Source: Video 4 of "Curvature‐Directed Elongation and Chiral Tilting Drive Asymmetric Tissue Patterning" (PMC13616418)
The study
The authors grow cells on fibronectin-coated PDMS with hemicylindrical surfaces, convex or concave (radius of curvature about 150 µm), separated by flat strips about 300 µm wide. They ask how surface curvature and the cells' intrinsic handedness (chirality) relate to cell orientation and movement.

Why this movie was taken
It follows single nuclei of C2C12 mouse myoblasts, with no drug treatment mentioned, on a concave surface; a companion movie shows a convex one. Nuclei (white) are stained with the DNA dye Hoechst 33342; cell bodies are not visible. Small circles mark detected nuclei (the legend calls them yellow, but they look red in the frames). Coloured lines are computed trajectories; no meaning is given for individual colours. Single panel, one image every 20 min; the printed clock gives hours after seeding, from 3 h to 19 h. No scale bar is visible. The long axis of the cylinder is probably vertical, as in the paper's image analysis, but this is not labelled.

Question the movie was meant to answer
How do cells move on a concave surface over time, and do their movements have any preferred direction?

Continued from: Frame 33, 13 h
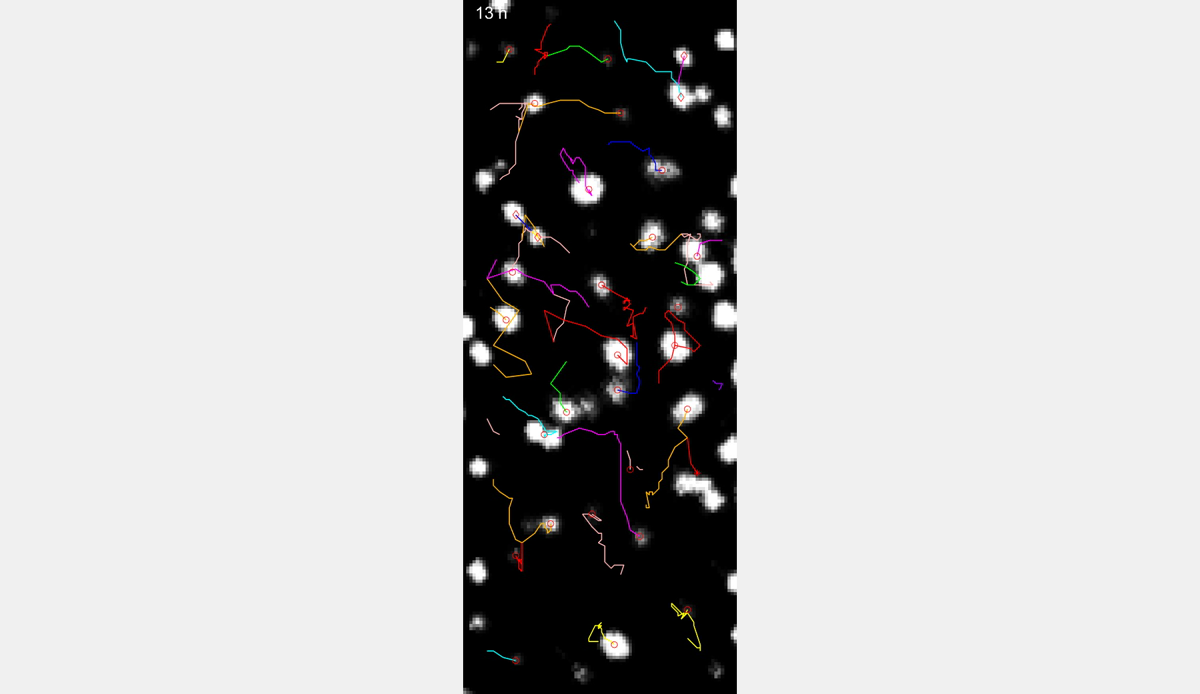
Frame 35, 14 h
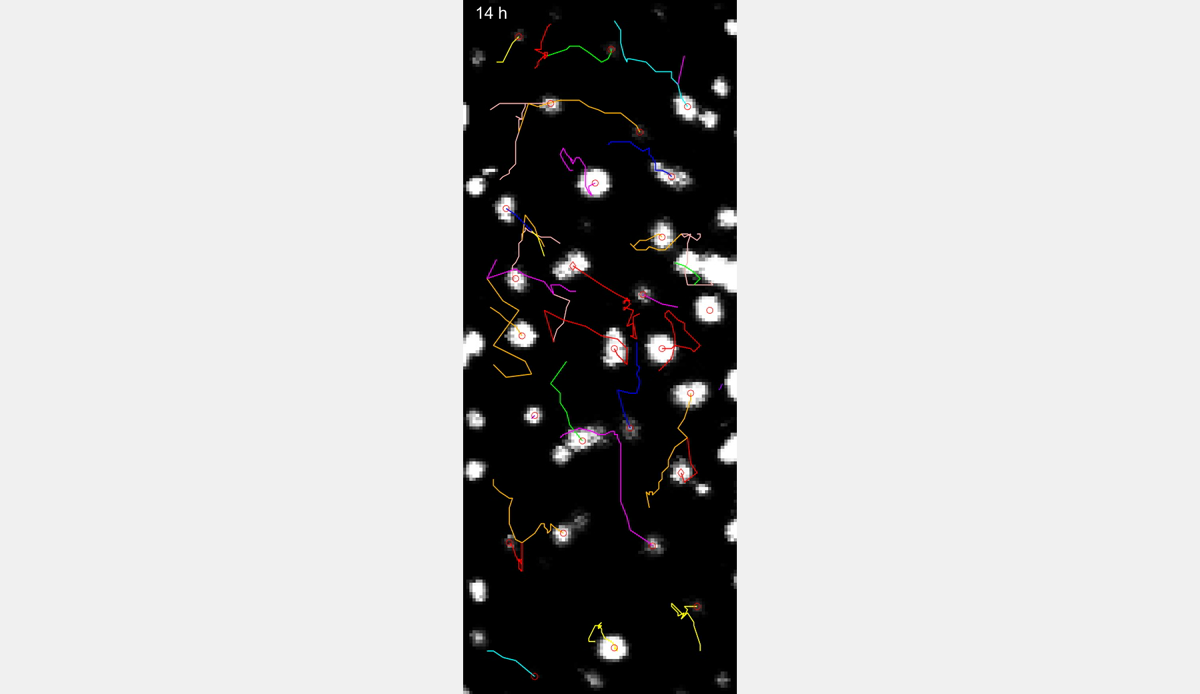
The myoblasts now move along a tilted axis as much as in one direction. Many, in both halves and from the top to the bottom of the trough, keep the shared oblique heading. Several central and right-half cells instead travel the opposite way along roughly the same diagonal, and a few bright nuclei hardly move, so drift is unlikely. Two-way traffic along one slanted line would fit cell bodies aligned at an angle to the trough, perhaps through chiral actin organisation, although neighbour alignment could also produce it.

The touching pair in the lower left half separates into two small, similar nuclei lying obliquely, making division the better reading. The upper-left sisters also part; the inner one appears to meet a cell arriving from near the midline, giving another contact without evidence of fusion.

The lower right-wall cluster opens within 20 minutes, while higher on that wall several nuclei crowd into one bright mass whose members cannot be separated.

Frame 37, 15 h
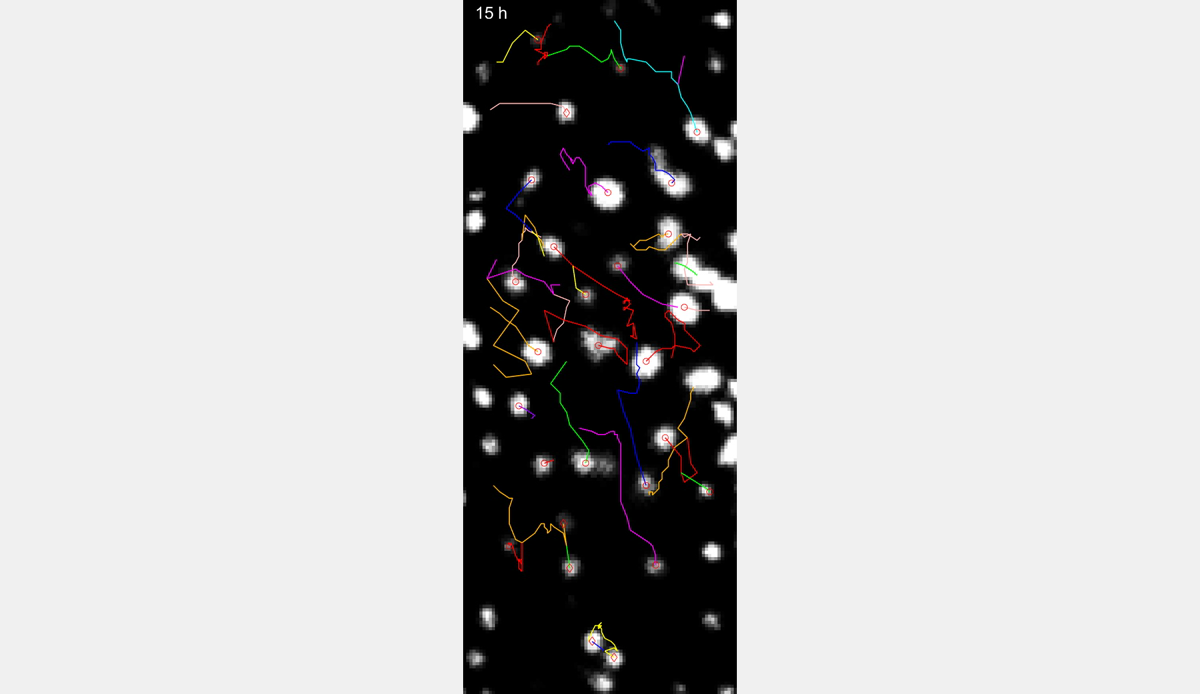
The myoblasts still travel both ways along the tilted line, which supports a shared axis more than a shared direction. The large upper-middle cell, a left-half cell and an upper-right cell keep the earlier oblique heading. Meanwhile, a central cell, a left-wall cell and a lower right-wall cell move the opposite way along similar slants. Chiral actin organisation could tilt such an axis, as could neighbour alignment, and exceptions remain: one upper-left cell crosses the diagonal, and others move mainly along or across the trough.

The upper-left encounter was transient. Its two nuclei part in opposite directions along the diagonal, probably continuing past one another.

Near the bottom, a large bright nucleus becomes bilobed, then two smaller, similar nuclei, probably another division. These sisters separate along roughly the same slant, but earlier splits differed, so this does not establish oriented division. A central bright nucleus spreads into a dim, irregular patch; division, overlap and defocus all remain possible.

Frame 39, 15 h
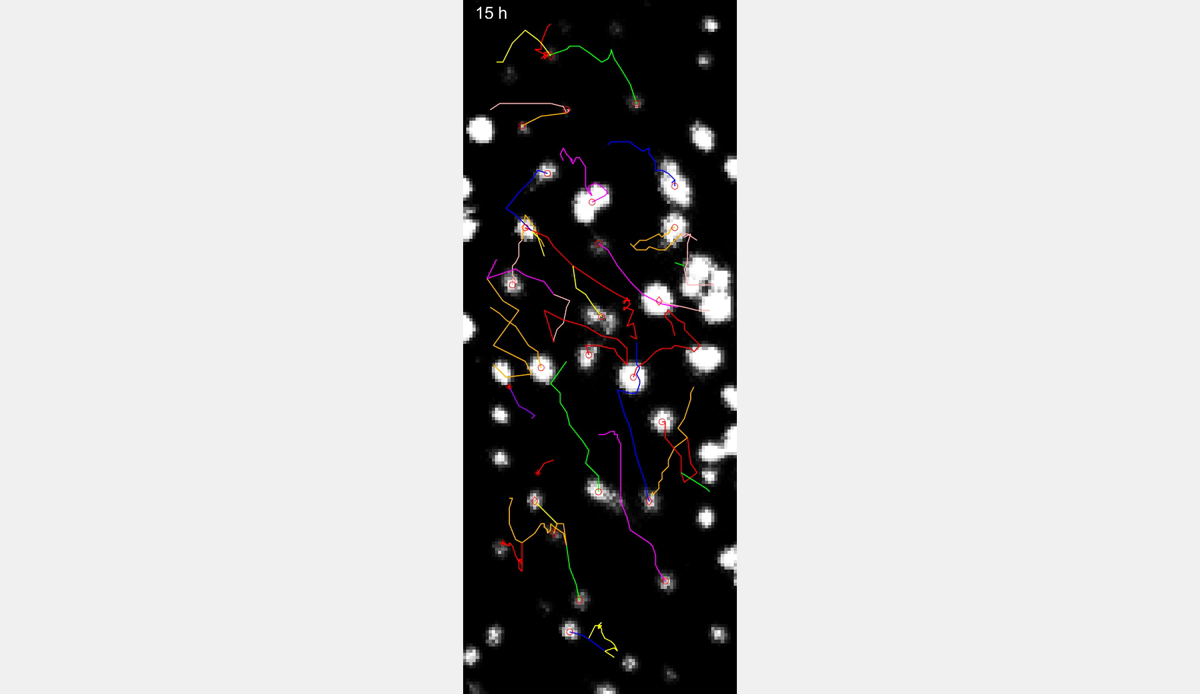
The myoblasts keep dividing while moving both ways along the tilted line. The dim central patch resolves into two small nuclei that separate within 40 minutes, so defocus alone looks unlikely and division is the better reading; one now lies beside an arriving cell. In the upper left, a bright nucleus becomes two faint spots. One moves outward and a faint nucleus nearer the midline may be its sister, so this is a probable division. The large upper-middle nucleus turns bilobed across the shared slant, suggesting another split, while the bottom sisters keep parting along it. Division axes therefore still vary.

Several midline and lower cells advance along the earlier oblique heading, while left-half and central cells retrace similar diagonals in reverse. Steps along the heading outnumber the reverse by nearly two to one (34 against 18 of 72), so the tilted axis now has a favoured direction without being one-way, whether from chiral actin or neighbour alignment. A bright central cell and an upper-left cell cut across it.

The crowded right-wall mass loosens into several distinguishable nuclei, so its cells had been packed or overlapping; their contact does not establish fusion.

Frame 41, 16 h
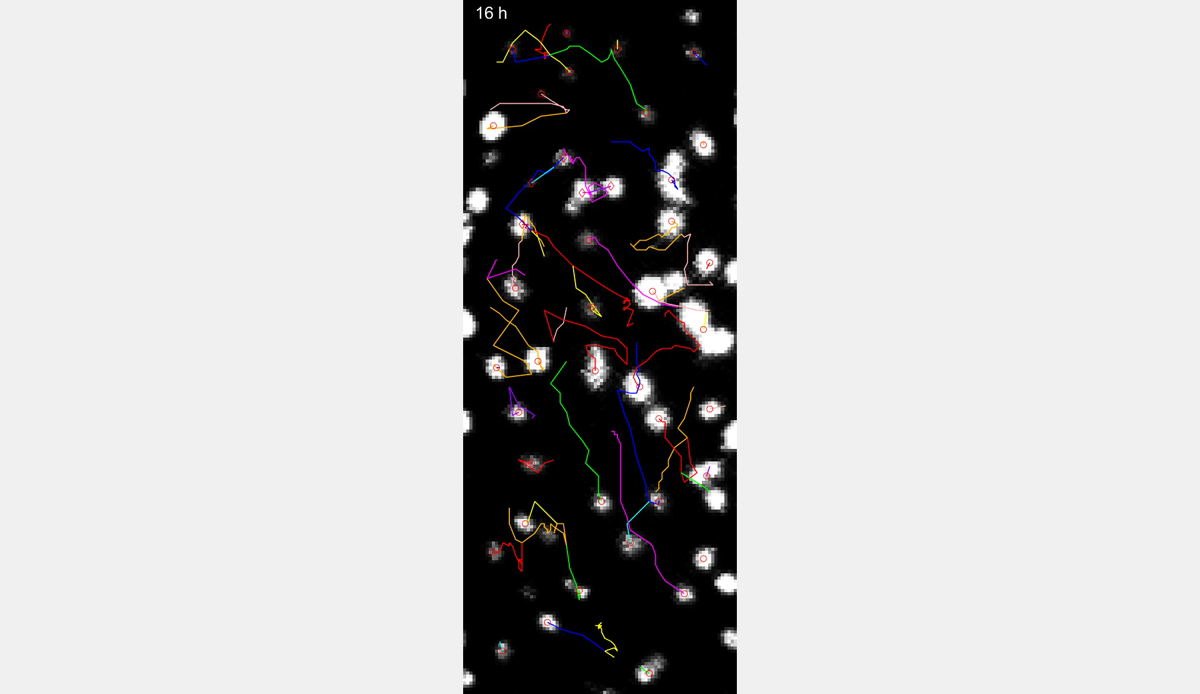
The myoblasts keep dividing and regrouping while their common slant fades for a time. The large upper-middle nucleus, bilobed in the last note, resolves within 20 minutes into two main nuclei that part across the earlier slant. That strengthens the division reading and again shows that split direction need not follow the migration axis; a small third spot beside them is unexplained.

Below the midline, a dim nucleus leaves its brighter neighbour along the earlier oblique heading, as does a lower right-half cell. A bright right-half cell, a dim cell above the centre and the inner bottom sister move the opposite way. Over the whole field, however, the two directions along the slant are equal (20 and 19 of 65 clear steps) and the paths across it nearly as common (26), so this interval does not by itself show a shared axis. Two left-wall cells crawl mainly inward and dim as they go, consistent with height or focus affecting Hoechst brightness.

The right-wall mass opens into separate nuclei, which then form smaller contacts. Near the centre, one putative daughter brightens and lengthens into an elongated unit; whether its sister or another cell has joined it cannot be told, and nothing shows fusion.

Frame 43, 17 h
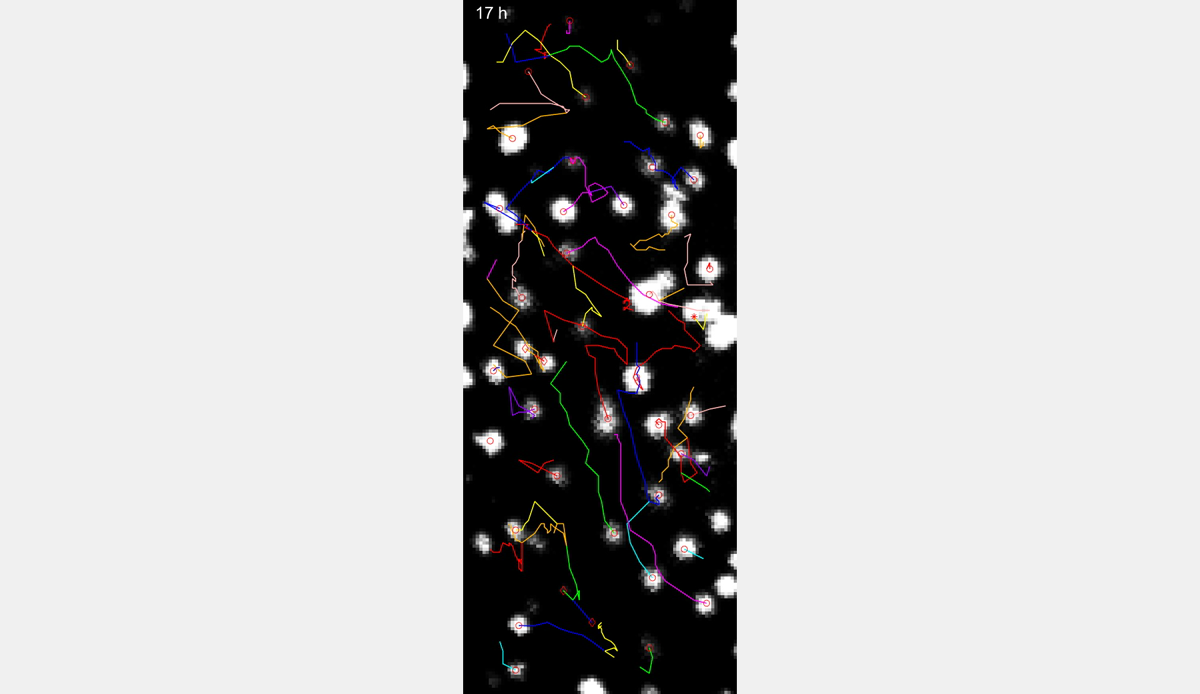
The myoblasts keep dividing while more tracked cells follow the earlier oblique heading than its reverse. Cells near the upper left wall, in the lower trough and on the lower right wall advance along that slant, while two lower right-wall cells and an upper-left cell go back along similar diagonals. Two dim cells above the centre cut across it and bright midline nuclei barely move, so a tilted axis remains plausible, with chiral actin or neighbour alignment as its source.

A bright left-half nucleus elongates within 20 minutes into two smaller nuclei lying along the slant, probably a division. The upper-middle sisters, by contrast, continue parting across the trough. In the upper right, a bright mass yields two dim nuclei, either daughters or overlapping neighbours.

On the upper left wall, two cells approach from opposite ends of the diagonal and meet. The elongated central overlap now travels along the trough as one unit, leaving prolonged contact or a single elongated nucleus possible; fusion cannot be judged without cell outlines.

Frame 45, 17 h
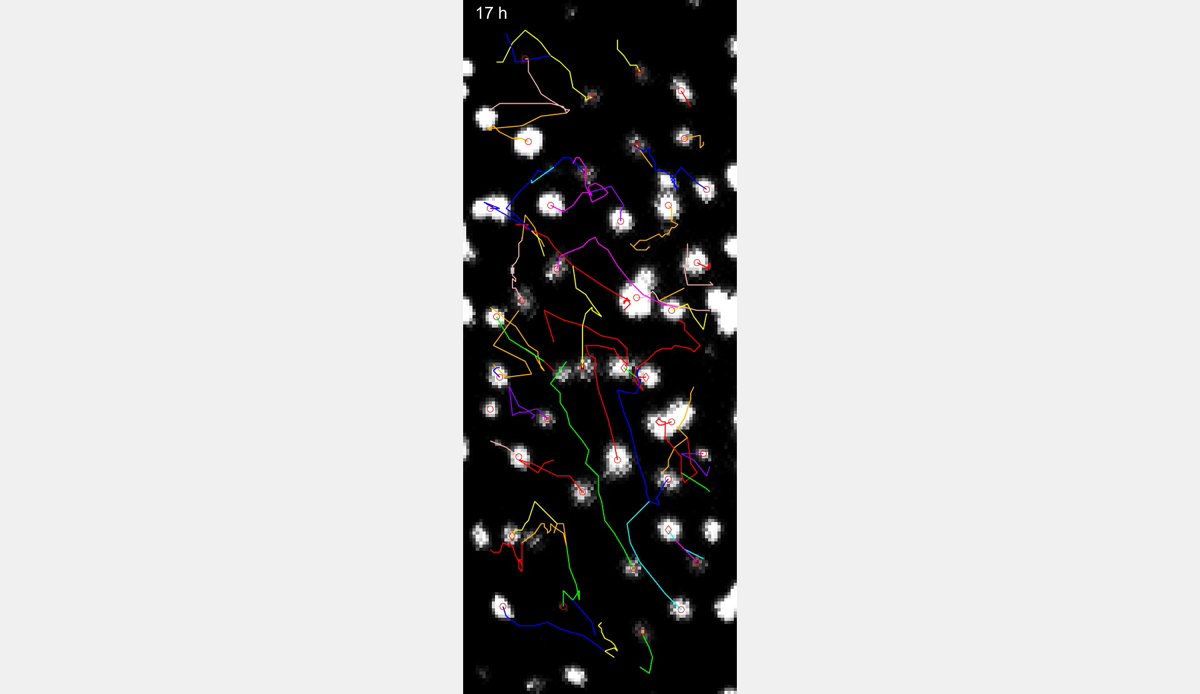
Division and oblique migration continue together. A bright midline nucleus widens across the trough within 20 minutes, then resolves into two neighbouring nuclei, probably sisters. The left-half sisters instead keep parting along the shared slant, which strengthens the earlier division reading; division direction still varies.

The earlier oblique heading is carried by two long-tracked lower cells and several left-half cells. A lower-left cell and a lower-right cell move back along similar diagonals. In the upper right, a dim nucleus advances while a bright one passes it the opposite way; their tracks are lost or swapped, so this is not a division. This supports a tilted, two-way axis, without separating chiral actin from neighbour alignment. A dim cell moves straight along the trough, and another cuts across the slant.

The upper-left pair pivots while in contact. Two right-wall nuclei crowd into one mass, and the central elongated unit continues along the trough but becomes more compact, so it may be one nucleus; neither case shows fusion.

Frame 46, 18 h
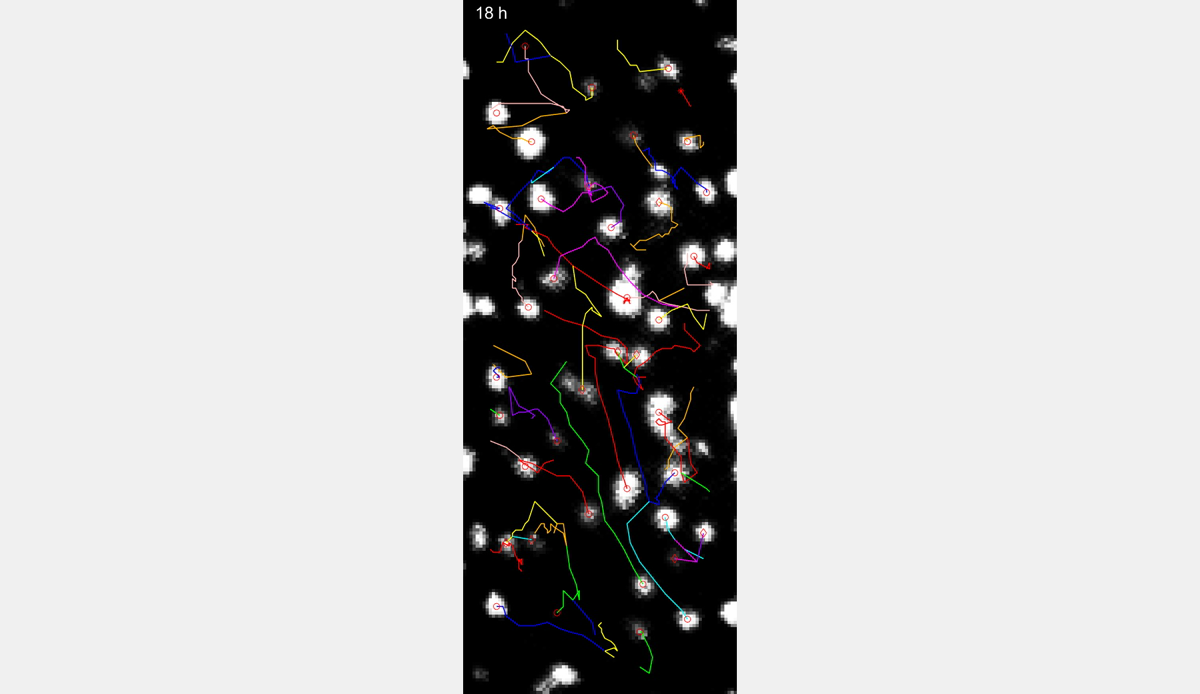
The myoblasts continue streaming both ways along the tilted line, with the earlier oblique heading strongest in the left half and along the midline. Several left-half cells, the elongated central nucleus and two long-tracked lower cells all advance along it. Two adjacent central nuclei, probably the recent sisters, instead retreat side by side toward the opposite trough end, and a left-wall cell appears to move outward along the reverse slant. Such simultaneous opposing paths are hard to explain by drift. Persistence over hours suggests stable front-rear polarity along a slanted body axis, with chiral actin or neighbour alignment still possible sources.

In the upper right, a bright and a dim nucleus pass in opposite directions; the dim cell's track probably jumps to the bright one.

The pivoting upper-left pair separates along the slant, so that contact was transient. The right-wall mass turns to lie more along the trough, probably as its crowded cells rearrange, while two faint cells above the centre draw together. No convincing new division or fusion appears.

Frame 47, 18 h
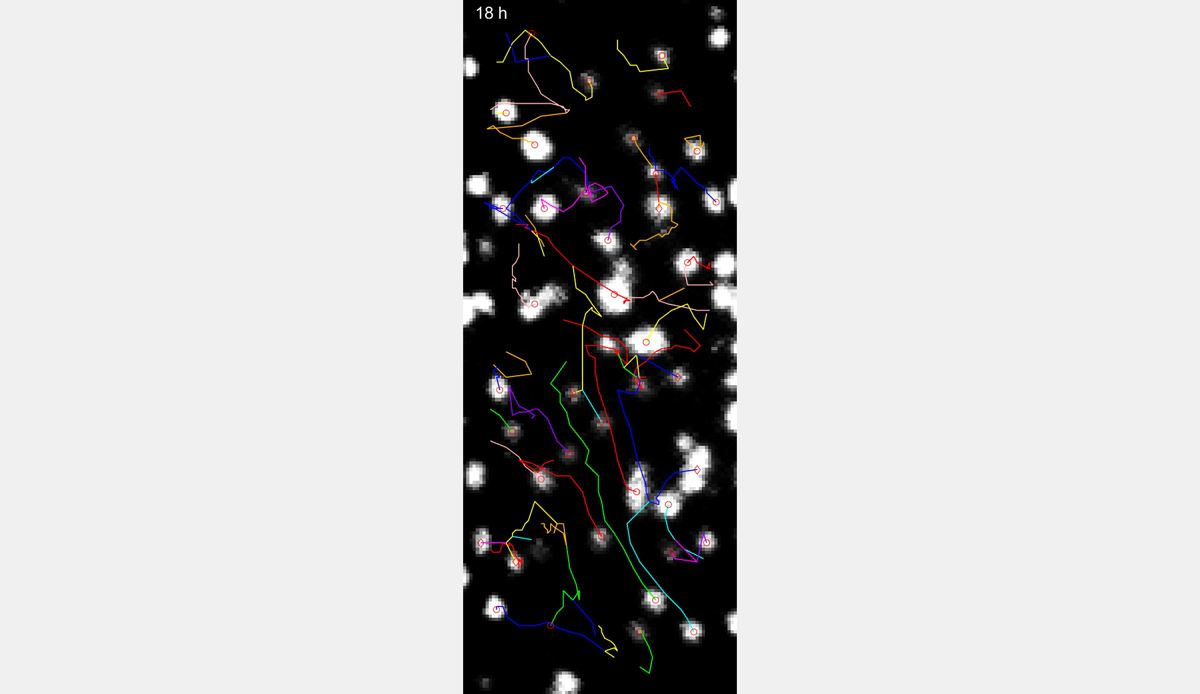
The shared oblique heading strengthens: at least four left-half myoblasts below the midline advance in near-parallel, the two long-tracked lower cells keep going, and two upper-right cells move outward the same way. Reverse traffic is sparse, including one upper-right cell, so this interval favours a direction as well as an axis. Persistent polarity along a tilted cell axis fits, with chiral actin or neighbour alignment still possible sources.

The faint pair above the centre parts along the slant, one nucleus advancing while the other lags, so their approach was transient. In the left half, a dim nucleus and a bright one now touch. Near the centre, an incoming right-half cell seems to join one recent sister in a broad bright mass, while two faint nuclei appear below; cells entering focus or daughters are both possible.

The right-wall mass disappears from its former place and a crowded group lies farther outward and down the trough. That shift is large for 20 minutes, so regrouping of several cells is likelier than one unit crawling. Neither fusion nor a firm new division is evident.

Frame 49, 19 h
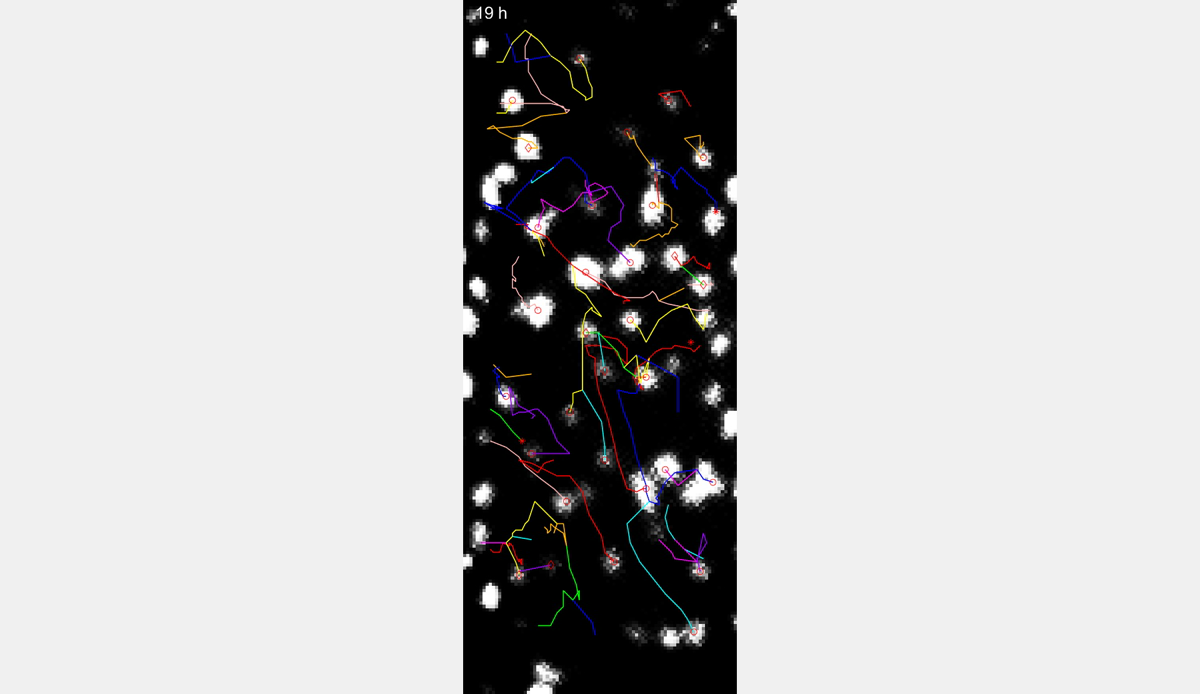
The myoblasts keep streaming along the tilted line, again in both directions and nearly equally (26 and 23 of 68 clear steps). Several left-half and lower cells keep the earlier oblique heading, while the large midline cell doubles back along its own path as a neighbour passes the opposite way. The leading lower-right cell nearly stalls and its long-tracked follower catches up beside it. Two tracks mislead: a left-half trail switches between dim neighbours, and a right-half trail makes an isolated jump.

The broad central mass gives way within 20 minutes to two smaller nuclei that part roughly along the slant, so overlap or division is likelier than fusion. In the right-wall group, one cell moves inward toward the opposite trough end as others shift outward.

The axis is now about as clear as at any time so far and lies about 30° off the presumed long axis in both halves, so what has strengthened is the line of travel more than one direction along it. That fits curvature guidance skewed by intrinsic chirality, but neighbour alignment remains possible, and this movie includes no chirality perturbation.

